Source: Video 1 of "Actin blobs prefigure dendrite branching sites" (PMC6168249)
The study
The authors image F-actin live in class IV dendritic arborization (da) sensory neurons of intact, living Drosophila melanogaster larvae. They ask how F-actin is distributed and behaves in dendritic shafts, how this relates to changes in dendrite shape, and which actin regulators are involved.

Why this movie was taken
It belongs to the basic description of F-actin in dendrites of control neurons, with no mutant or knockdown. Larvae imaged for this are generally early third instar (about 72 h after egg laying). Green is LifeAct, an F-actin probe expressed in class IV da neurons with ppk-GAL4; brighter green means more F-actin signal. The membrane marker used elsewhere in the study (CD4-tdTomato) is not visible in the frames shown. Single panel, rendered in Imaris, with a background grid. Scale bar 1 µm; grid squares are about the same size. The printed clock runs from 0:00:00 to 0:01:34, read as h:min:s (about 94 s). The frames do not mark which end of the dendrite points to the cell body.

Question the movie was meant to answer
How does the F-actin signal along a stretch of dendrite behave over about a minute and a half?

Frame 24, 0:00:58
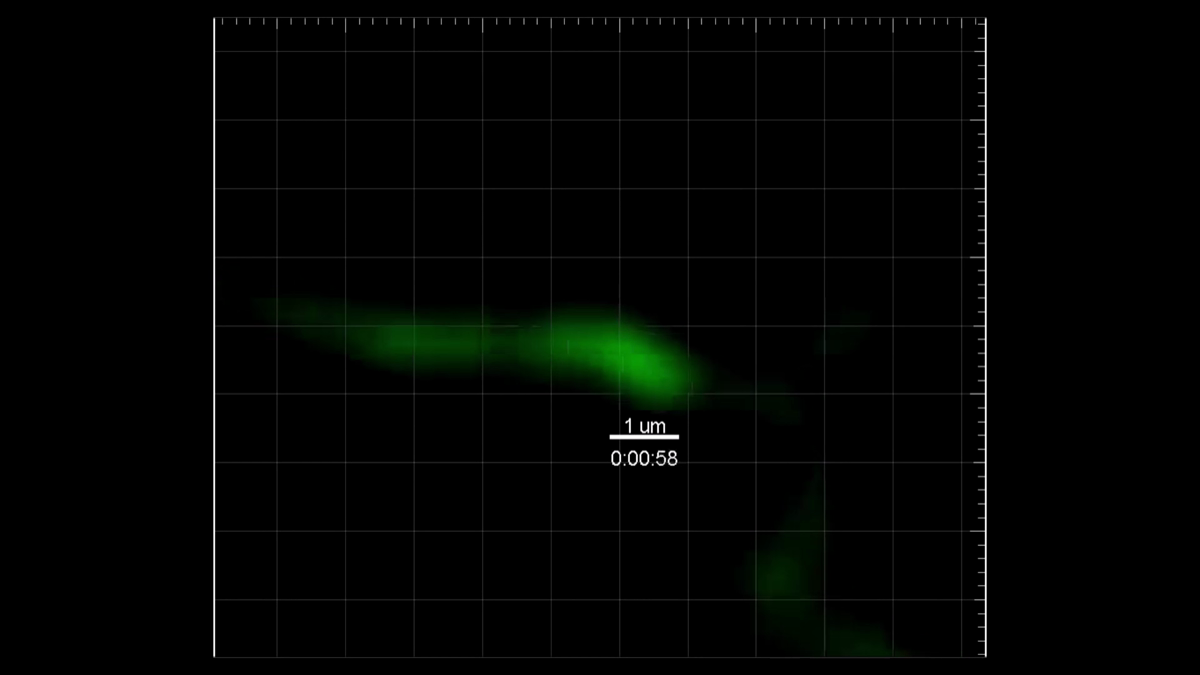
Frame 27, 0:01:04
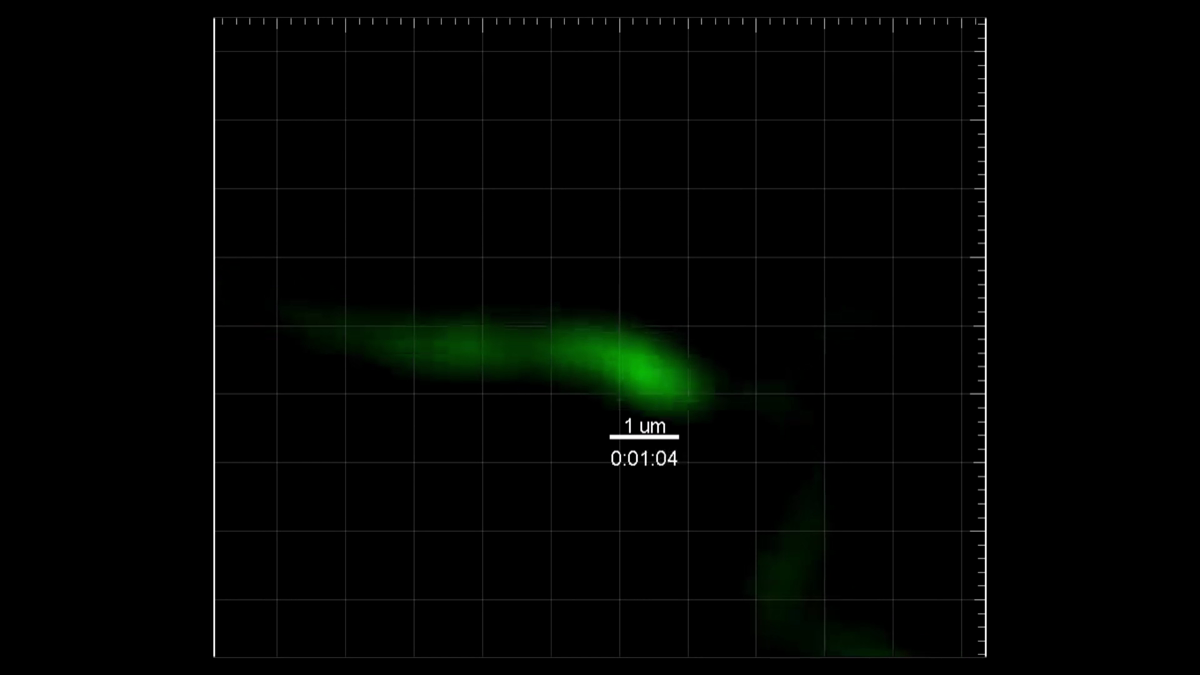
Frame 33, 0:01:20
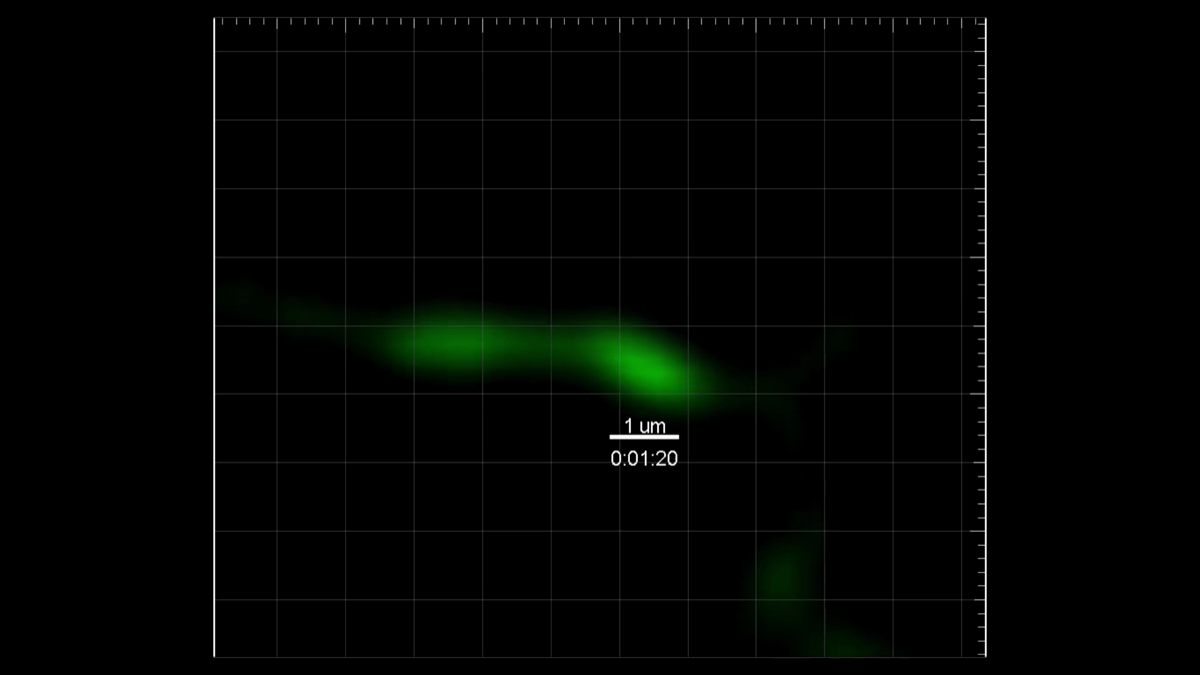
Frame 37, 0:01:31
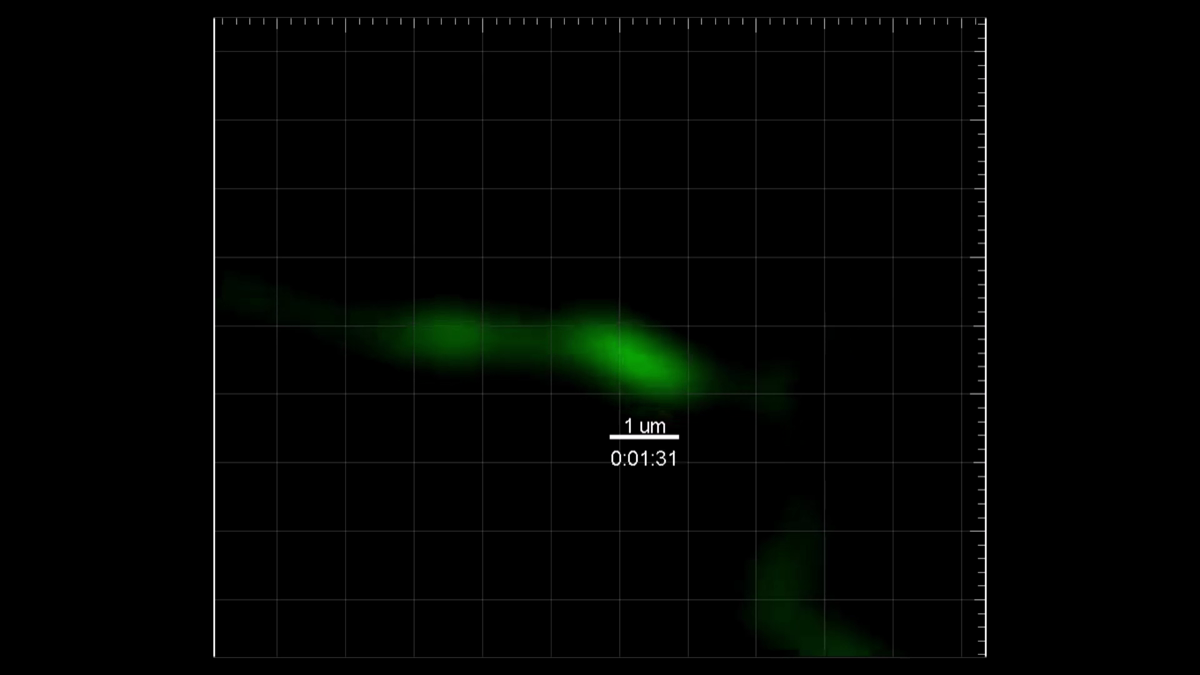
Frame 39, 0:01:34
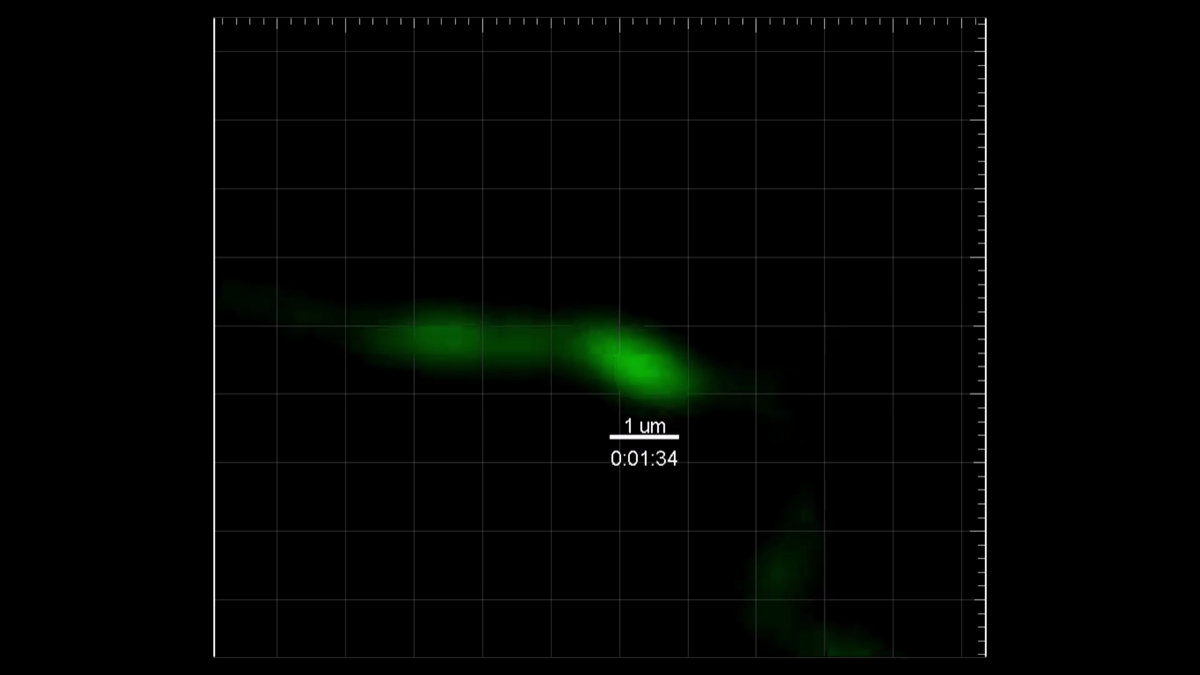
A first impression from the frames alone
The travelling domain stops at a fixed boundary and is held there. Seen: after about 0:58 the main peak stays within a few tenths of a micrometre until 1:34 and stays bright. Its leading edge never clearly passes the limit held by the smaller domain's edge at the start. The peak rests slightly short of that domain's original peak. A faint fork lies just beyond. Inference: the same boundary held back two successive pools, so it is probably a property of the dendrite, such as a calibre drop, branch junction, adhesion, diffusion barrier or local lack of nucleators. A stalled domain beside a fork could be a depot for branch growth, but no new branch is seen.

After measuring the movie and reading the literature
Moving actin cluster pauses near a dendrite fork
In one movie, a cluster of actin filaments glides along a fly nerve-cell branch for about a minute and then pauses for at least half a minute near a bend; the paper already describes such pauses, and whether a fixed barrier causes this one is untested.

What cannot be tested comes first. Video 1 has no membrane channel and ends during the stall, so a thinner shaft, a junction and a dive out of focus cannot be separated, and release or branching cannot be seen. The cause is untested.

The stop itself is seen, once. After removing seven near-duplicate frames, the bright actin cluster moves at 1.87 +/- 0.04 um/min for 58 s, then has no net speed (0.02 +/- 0.15 um/min) to 94 s; the best single break is 68 s. It keeps its brightness and total signal does not fall. It rests about half a micrometre short of where a smaller cluster sat at the start.

Whether both met the same limit is mixed. At fixed intensity thresholds the two fronts agree within 0.06-0.13 um, about the scatter of a still landmark. Relative to each cluster's own maximum, the second stops 0.18-0.36 um short. The first cluster is present at frame 1 and fades in place, so it was never seen to arrive or be held back. The stalled front is no steeper than the same cluster's moving front, so its shape does not demand a wall.

Five other movies were opened. Blobs dwell or stall in four (2, 6, 7, 8). They cross a junction in three (3, 7 and, less surely, 6), and in Video 2 one leaves a junction on which it started. None shows a limit that is never passed. One result goes against the simplest reading: in Video 8 a stretch 2-3 um short of a junction is filled, empties and is filled again minutes later. The membrane marker shows no narrowing there, and the second blob creeps on by about 0.8 um. That is a preferred resting place at most.

The source paper names the behaviour. Actin blobs travel both ways and stall; 24% of stalls precede a branch and the rest disperse. Fig. 1 C, its figure for this movie, shows the blob at the bend at 96 s, but the kymograph ends at 66 s and the hold is not discussed. A later paper on the same neurons says the factors that set where branches start from blobs are not defined.

I read this as one ordinary blob stall, about 70% likely. What might be new is narrow: successive blobs stopping at the same site. It rests on one incomplete case here and one in Video 8, about 15% likely. Long two-colour movies comparing repeated stall positions with calibre, junctions and randomised positions would test it.

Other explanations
1. A fixed structural feature (calibre drop, junction, adhesion) that stops successive blobs: about 18%. For: fixed-threshold fronts agree within error; apparent LifeAct width falls from 0.6 to 0.3-0.45 um beyond 7.4 um, though clipping by the display floor could give this. In Video 8 the stretch 2-3 um short of the lower-left junction is bright at 0.4-2.7 min, nearly empty at 3.4-5.3 min and bright again from 7.6 min. Against: relative fronts differ by 0.18-0.36 um; the first pool was never seen arriving; at the Video 8 site membrane width does not drop (FWHM 0.70-0.78 um throughout) and the late blob creeps on from -2.6 to -1.8 um; junctions are crossed in 3 of 5 movies. Front shape is neutral: the moving blob's half-fall (0.58-0.64 um at 28-40 s) equals the stalled one's (0.59 um at 80-94 s).
2. Optical edge, the shaft leaving focus: about 10%. For: no membrane channel; bottom ROI falls from 9.6 to 5.0 and left-end ROI from 7.0 to 3.5, so focus or stage may have shifted. Against: the peak holds and brightens slightly.
3. Drift, bleaching or repeated frames as the cause: about 2%. The left shoulder moves 0.1-0.2 um while the peak moves 1.8 um; duplicates removed.
4. Depot for branch growth: untested; no protrusion by 94 s.

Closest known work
Nearest: PMC6168249 (source, opened). Same neuron and probe; blobs stall, hold intensity, then branch or disperse. Left over: only whether successive blobs stop at the same place, which it does not discuss in what I read.
PMC12516318 (opened, passages): class IV da neurons, LifeAct; motile blobs arrive before branching; factors fixing location and timing 'have not been defined'. Differs: about Spire.
PMC8534399 (opened, passages): review repeating the stall-then-branch result.
PMC8290545 (opened, passages): C. elegans PVD swellings preconfigure branch sites, likened to actin blobs. Differs: no arrest at a boundary in those passages.
PMC5372798 (opened, passages): neurite width sets the interval between actin waves in cultured neurons. Differs: not about arrest.
PMC4805541 (title and opening only): actin waves widen neurites.
PMC6168268 (spotlight): could not be opened.

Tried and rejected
Corrected on re-check: I first concluded that the two fronts agree only near the display floor. A check shows agreement within 0.06-0.13 um at thresholds up to 4000; only relative measures separate them. I had also said no repeated site was seen; Video 8 has one.
Front steepness as evidence of a wall: uninformative. Leakage into thread or fork after the stop: no sustained rise, but near the display floor, so weak. Calibre drop at the Video 8 site: not found; no positive control for calibre detection was run.
Limits: hand-drawn paths, 19-23 s sampling; Video 6 peak identity uncertain at 4.4-4.7 min; no randomised test of stall positions, too few events. Fig. 1 C could not be registered to the movie because figure pixels are not available to scripts.

